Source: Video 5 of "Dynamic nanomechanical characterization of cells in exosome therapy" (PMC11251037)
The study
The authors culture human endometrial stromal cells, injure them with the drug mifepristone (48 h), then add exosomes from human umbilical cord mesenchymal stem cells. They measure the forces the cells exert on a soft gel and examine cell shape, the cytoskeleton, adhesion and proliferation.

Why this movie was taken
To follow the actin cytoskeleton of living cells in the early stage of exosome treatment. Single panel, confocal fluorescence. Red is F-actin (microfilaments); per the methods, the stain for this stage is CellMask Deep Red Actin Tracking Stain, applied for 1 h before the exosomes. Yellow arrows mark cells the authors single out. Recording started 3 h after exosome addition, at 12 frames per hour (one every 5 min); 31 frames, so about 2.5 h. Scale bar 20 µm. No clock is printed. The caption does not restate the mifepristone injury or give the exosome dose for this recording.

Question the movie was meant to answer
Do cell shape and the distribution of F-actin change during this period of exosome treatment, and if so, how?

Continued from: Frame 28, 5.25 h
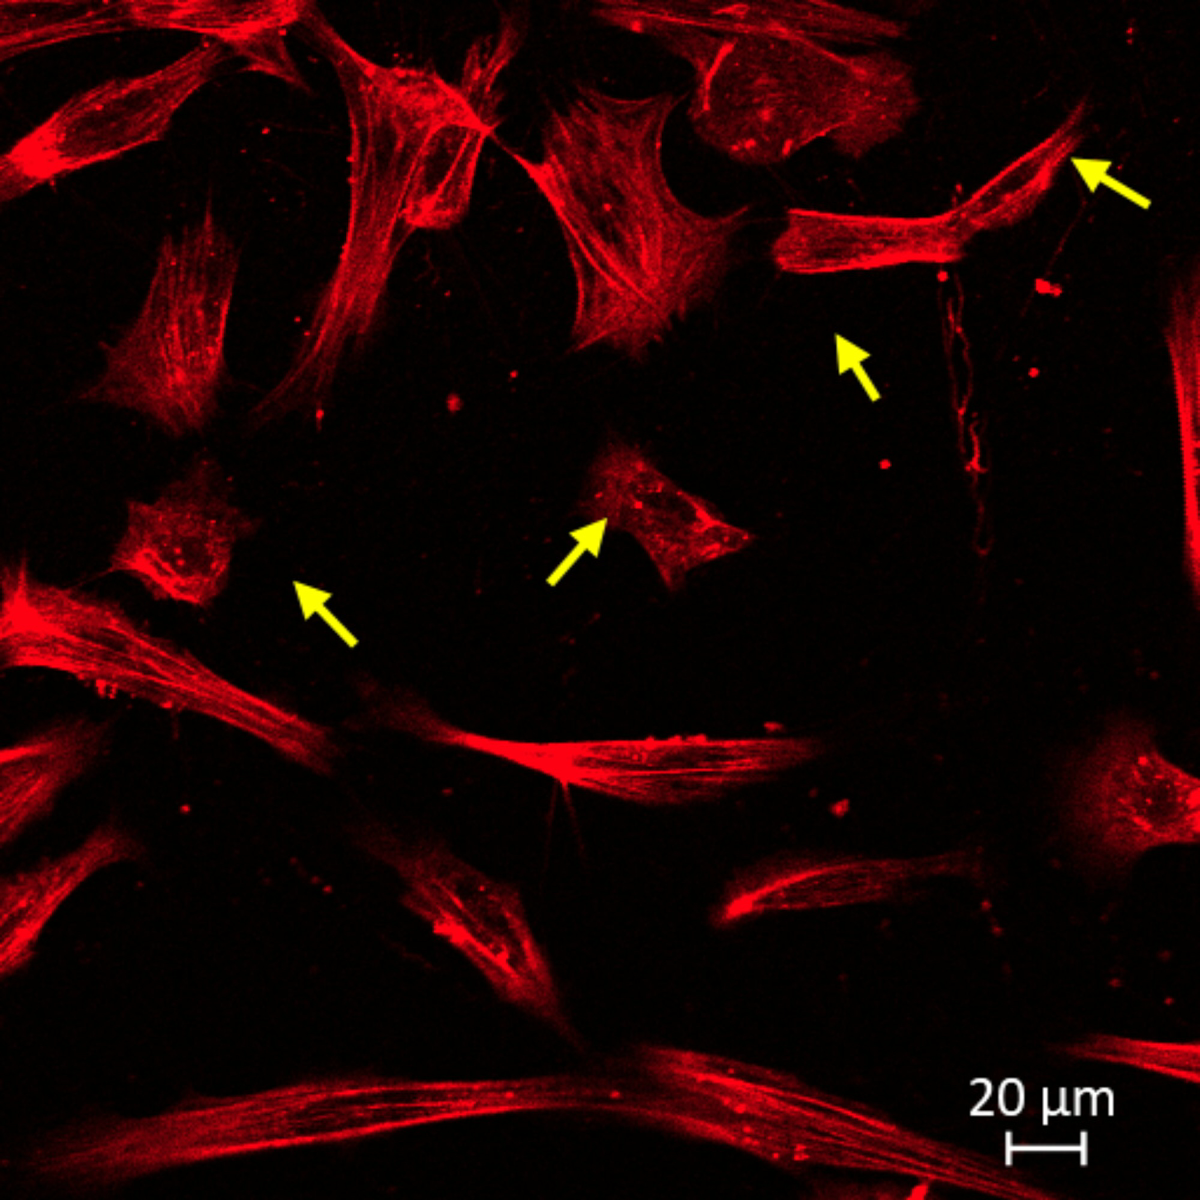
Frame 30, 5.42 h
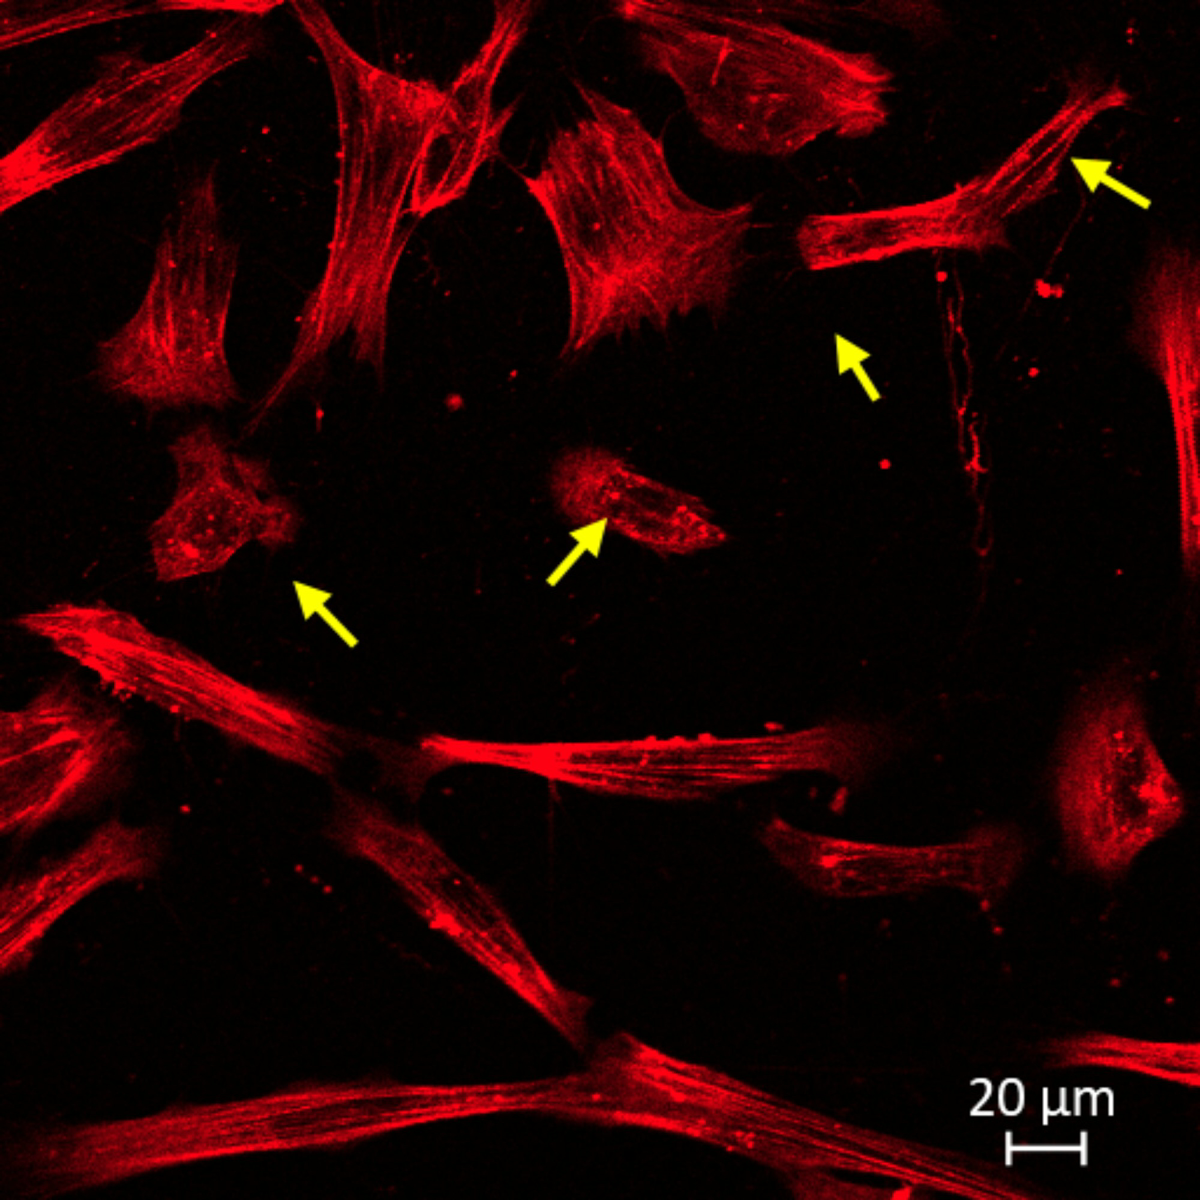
The stromal cells are coordinating rear withdrawal with front spreading again, so released ends become movement as well as shortening. The left arrowed cell rounds its body by 5.33 h while keeping a faint veil ahead, so its total area hardly changes; then its curved rear band shrinks to a patch and it becomes angular behind a front split into two lobes. Probably competing protrusions share the front as rear tension eases. The cell at the right border shows clearer polarity by 5.42 h, with a broad, faint front and a pointed, F-actin-rich rear. The central arrowed cell loses its lower corner by 5.33 h and keeps advancing.

The polygonal cell withdraws one end and narrows around denser bundles, while a thin sheet bridges the gap at its other end. The long central spindle's bright tip draws in there by about 15 µm and the cell widens opposite, so contact may bias its direction. The small spindle's bright tip disperses as both ends respread, and the fan-shaped cell at the top regains fine bundles, showing their loss was reversible.

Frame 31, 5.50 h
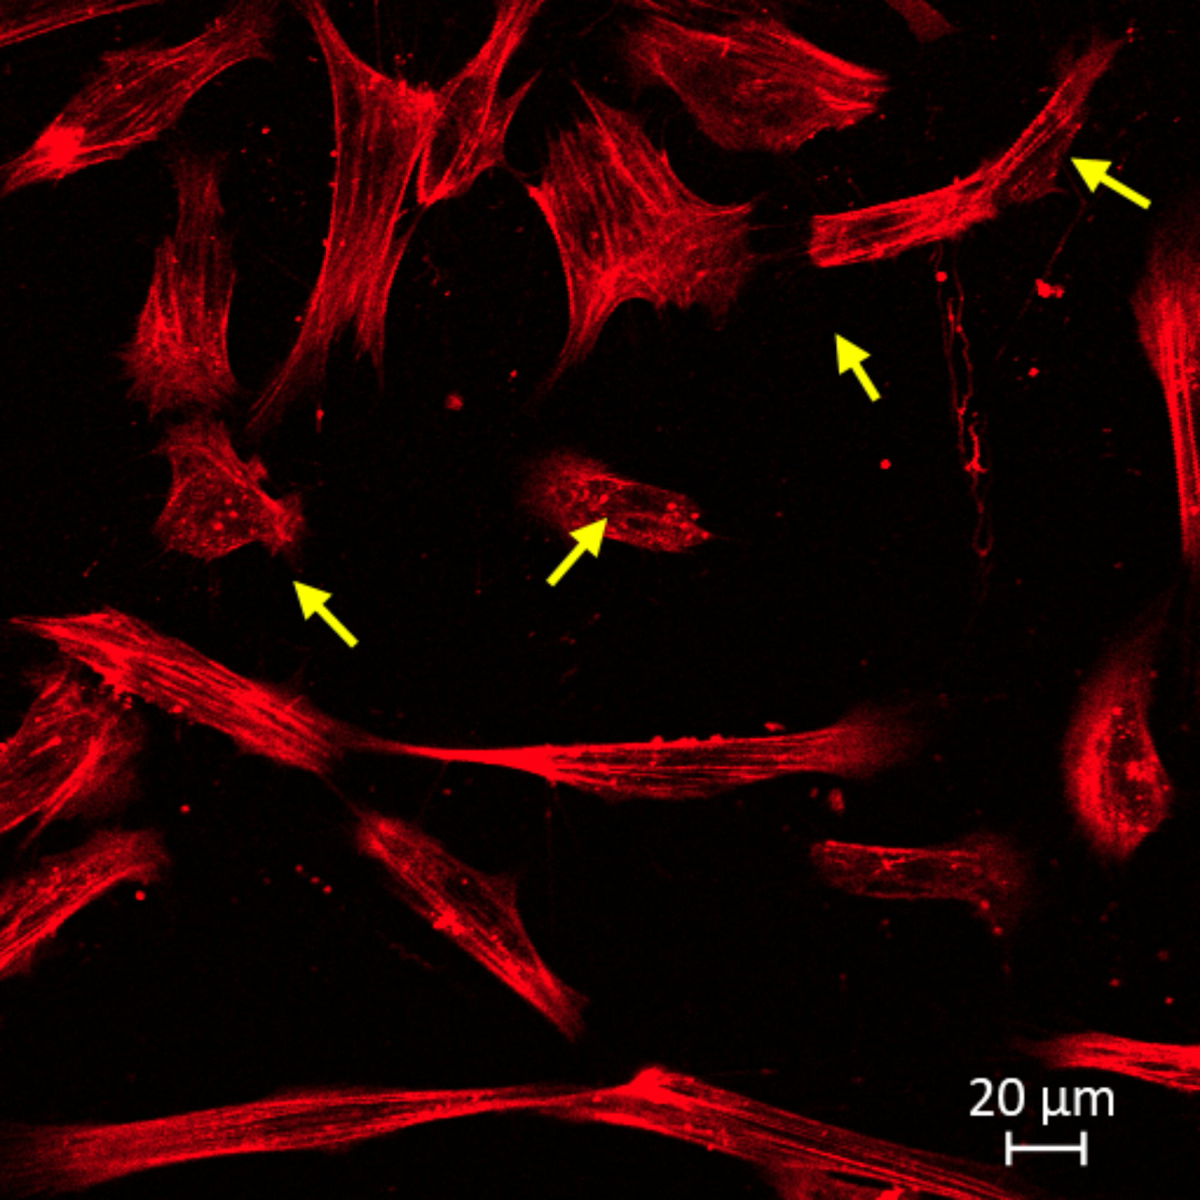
The stromal cells are still exchanging broad edges for tensed F-actin cables as the recording ends. In the left arrowed cell, the pointed rear withdraws about 5 µm and rounds off, while an oblique bundle forms from the upper front to the side lobe, bordering a concave edge. Probably both lobes have adhered and myosin is aligning filaments between them.

The thin sheet beside the polygonal cell gives way to a taper continuous with the long central spindle, so that sheet probably belonged at least partly to the spindle. The lower diagonal cell pulls back from this junction, and the bottom spindle's corner recoils into an F-actin clump. The small spindle loses about 12 µm of one end, and the right-border cell's pointed rear shortens as it elongates. The central arrowed cell keeps advancing.

Over 2.5 hours, every arrowed cell ends spread: the central one at more than twice its starting area, the upper-group pair bundled and aligned, the left one only back to its starting area after rounding in between. That fits cytoskeletal recovery, but without untreated cells exosomes cannot be credited. Stain brightness cannot be read as actin assembly either, since cell-free threads brighten about threefold.

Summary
Endometrial stromal cells set their shape by balancing adhesion against actomyosin tension, probably with branched actin pushing their broad, dim fronts outward. F-actin bundles appear where cells hold discrete corners; compact cells show mainly a cortical rim. At 3.00 h spindles, polygonal cells and five rimmed cells coexist. Thereafter cells repeatedly stretch, lose an anchor and respread. The long central spindle alone loses about 45-65 µm from one end within single five-minute intervals, by 3.17, 3.50, 3.92, 4.17 and 4.67 h.

The central arrowed cell opens its rim into a sheet by 4.00 h, then migrates with unstable polarity. The left arrowed cell, already spread at 3.00 h, becomes a rimmed lens of less than half its area by 3.67 h, reopens from 4.50 h and ends angular, partly bundled and back at its starting area. The arrowed cells beside and right of the upper group start as rims, spread with setbacks, then abut and align by 5.50 h with long F-actin bundles. Bundles also dissolve and re-form within minutes, so they record current tension rather than lasting repair.

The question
The movie answers the descriptive question clearly for individual cells: shape and F-actin distribution both change as rounded cells spread. Comparing 3.00, 4.00 and 5.08 h shows the central cell exchanging its closed rim for a spread, then angular form, its area rising from about 200-300 to 700 µm². The cells near the two upper-right arrows go from rims to bundles by 5.50 h. The path is not one-way: the left cell rounds and respreads, a cell at the right border spreads and re-rounds between 3.08 and 3.33 h, and two spread cells round up by 4.42 h. Rounding may be active contraction: in the study's Supplementary Video 3, an exosome-treated cell's mapped forces are strongest while it is compact, about 200-365 min after exosomes, and weaken as it respreads.

For the population, the answer is partial. Few cells are followed and some identities are uncertain. Cells brighten steadily, but stationary cell-free threads brighten about threefold, so staining or focus changed and total F-actin cannot be compared over time. Exosome uptake by mifepristone-injured stromal cells is time-dependent over hours [PMC7204211], so uptake could still be under way, but exosomes are not labelled here. Without untreated or uninjured cells, or a pre-exosome baseline, the movie cannot attribute these changes to exosomes.

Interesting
1. Long spindles lose tails abruptly. Stored tension may exceed adhesion strength; the recoil is clear, the cause probable. One torn-off arm scrap stays stretched for over fifteen minutes, then becomes a round dot by 5.00 h, as if its own anchor failed. Image paxillin and myosin II while measuring gel traction, faster than one frame per five minutes, and test myosin inhibition.

2. Beaded fine threads near the upper-right cells persist from 3.00 to 5.50 h without their maker, and a similar faint thread appears along the track of the spindle that withdraws there. They are probably retraction fibres. Migrasomes form by local swelling of such fibres, with tetraspanin-4 stabilising the swellings [PMC9950420]; the beads could be migrasomes or merely membrane fragments, and I am unsure which. Tetraspanin-4 labelling and electron microscopy would distinguish them, and tracking could test whether later cells follow them.

3. By 5.50 h neighbours align end to end: the upper-right pair, the polygonal cell with the central spindle, and the bottom pair. Contacts may transmit tension and bias polarity, but chance overlap is possible, so confidence is low to moderate. Label N-cadherin, cut one partner's bundle by laser and watch for recoil in the other, and compare alignment with and without exosomes.

